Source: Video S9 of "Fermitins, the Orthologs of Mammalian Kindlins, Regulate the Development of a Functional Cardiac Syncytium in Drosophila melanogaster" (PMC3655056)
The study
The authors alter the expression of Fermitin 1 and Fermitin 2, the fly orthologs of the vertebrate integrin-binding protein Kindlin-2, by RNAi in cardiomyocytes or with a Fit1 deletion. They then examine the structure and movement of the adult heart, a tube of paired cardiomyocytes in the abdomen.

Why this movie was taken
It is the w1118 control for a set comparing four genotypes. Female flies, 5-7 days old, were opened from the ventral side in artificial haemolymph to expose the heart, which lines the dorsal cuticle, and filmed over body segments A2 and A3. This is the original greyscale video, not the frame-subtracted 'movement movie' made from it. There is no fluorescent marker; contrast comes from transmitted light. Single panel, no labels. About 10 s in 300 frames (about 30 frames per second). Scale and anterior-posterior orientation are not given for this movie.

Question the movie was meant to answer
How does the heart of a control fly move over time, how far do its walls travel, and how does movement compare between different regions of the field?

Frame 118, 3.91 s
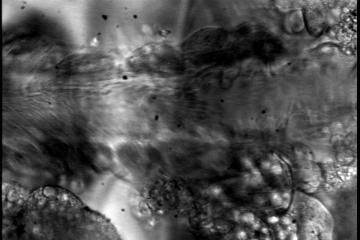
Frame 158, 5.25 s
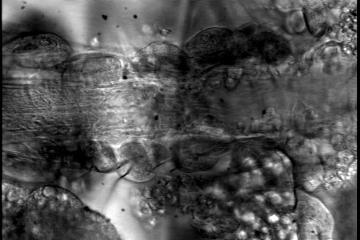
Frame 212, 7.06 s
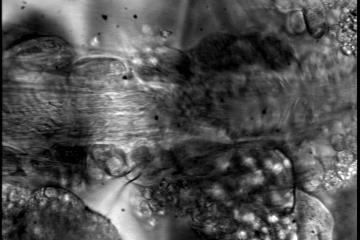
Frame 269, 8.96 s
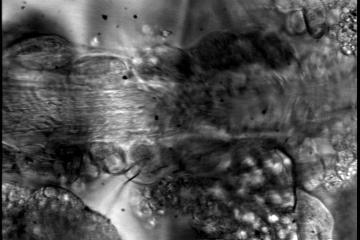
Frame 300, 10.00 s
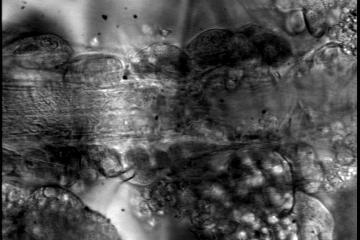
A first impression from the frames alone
One side of the heart switches to an inward rest for two beats, then returns, in two separate episodes. Seen: the kymograph trace on this side rests nearer the lumen at about 4.5-5.4 s and 7.9-8.7 s, and the movie opens in a similar place. Both complete episodes last two beats, and the rest of the recording returns to an outer position. The opposite row barely moves, so the whole heart is not being carried across. Within the second pause of the first episode the trace already moves partly outward, so the hold may ease before the beat that ends it. Inference: an alary, ventral or body-wall muscle contracting for about a second could hold that side in. Pressure from neighbouring tissue or incomplete local relaxation are alternatives. Three occurrences are too few to claim a slow rhythm.

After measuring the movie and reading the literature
Tissue beside a fly heart rests off-centre briefly
In one opened fruit fly, cells along one flank of the beating heart twice came to rest a few pixels sideways and inward for two beats and then slipped back, while the heart kept nearly the same rhythm; the cause was not tested.

No test of cause was possible: no muscle was labelled or cut, and the recording lasts 10 s. What follows is seen unless called inference.

The lower flank of this heart carries pericardial nephrocytes and fine strands. In frames 132-160 and 234-261 they come back from each beat to a different place. A template on them rests 4.3-5.3 px left in 5 of 5 marked pauses (two two-pause episodes and the opening pause) and in 0 of 16 others, which lie within -1.3 to +0.4 px. The new layout is visible by eye. A still cuticle patch stays within 0.1 px, and no frames are duplicated. The episodes are real in this movie.

The description needs correcting. The two-level part is sideways. The inward part is graded: about -4 px in three episode pauses, -1.9 in the fourth, and -2 to -3 in four ordinary pauses. The left lower heart wall follows this graded variation and does not mark the episodes. Easing within the second pause of the first episode is confirmed. The opposite row is quiet in the episodes, but near frames 66-77 it rests 7 px outward for one pause.

Cause is inference. The nephrocytes move 4-6 px and fat under 1 px, which suggests a non-cardiac muscle (about 45%). Several results go against a simple pull: right-hand tissue shifts slightly right while the strand shifts left, as if something swelled between them; the episodes begin and end on beats, as a catching strand might; episode intervals average 14.75 frames against 14.0. Alary contraction on that side would be expected to pull outward, so that version is weakest.

Of four other raw movies, one (S11, Fit1 deletion) has a flank shift of about four pauses with the heart still beating; its heart wall moved too. S1, S5 and S13 show none by vertical rest deviation, a measure that detected S11 but could miss purely sideways shifts. The exact two-beat pattern repeats in 0 of 4.

The paper does not discuss this. Fig 6C's w1118 strip looks different in its last two beats, but I cannot tie it to this movie. The nearest paper opened, a review of alary muscles, reports no consistent link between alary activity and heart rate and leaves active function open. Movement of other tissue in an opened abdomen is ordinary; the lesson is that flank resting position can shift by itself.

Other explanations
1. Pressure or bulging from viscera or fat, perhaps out of focus (about 30%). For: strand and right-hand tissue move apart, left and right, as they would around something swelling between them; fat moves weakly inward at the same time. Against: visible fat moves under 1 px, so it is not itself the pusher; a hidden organ remains possible.
2. Passive two-position strand that catches and slips with beats (about 20%). For: onset and end fall on beats and dx has two levels. Against: right-hand tissue marks the same five pauses, though by under 1 px, so this is weak counter-evidence.
3. Incomplete local cardiac relaxation (about 5%). For: the lower wall rests 2-3 px inward in many pauses, and episode intervals average 14.75 against 14.0 frames. Against: the same wall level occurs in pauses 4, 5, 7, 9 without the sideways shift.
4. Stage drift, splice or duplicated frames: not supported.

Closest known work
Nearest paper opened: PMC10822924 (review of alary muscles). Same: muscles outside the heart tube attach to it, and early work found no consistent link between alary contraction and heart rate. Differs: the passages I read describe no one-sided, one-second rest shift in adult Drosophila, and leave active versus elastic alary function unresolved. What is left as new is only the description of brief flank shifts in this preparation, not a mechanism.
Search openings only, not opened: PMC2944847 (periodic ventral abdominal contractions in mosquitoes); PMC5936059 and PMC4068974 (matrix tying heart, nephrocytes and alary muscles); PMC5362267 (diastolic failure with age in the fly heart).

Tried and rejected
Two-position inward switch of the heart edge: rejected, it is graded. A uniform pull along the heart, which I first favoured from the flow maps: withdrawn, the right-hand patch moves the opposite way. Drift and splice: rejected. Visible fat body as pusher: not supported. S10 as replicate: rejected, r = -0.997 with this movie's frame differences. S11 flank template 17-20 px had match only 0.63-0.65, so I use optical flow, about 4-15 px depending on block. The search may miss horizontal-only shifts in S1, S5, S13, because the summary there used vertical deviation.

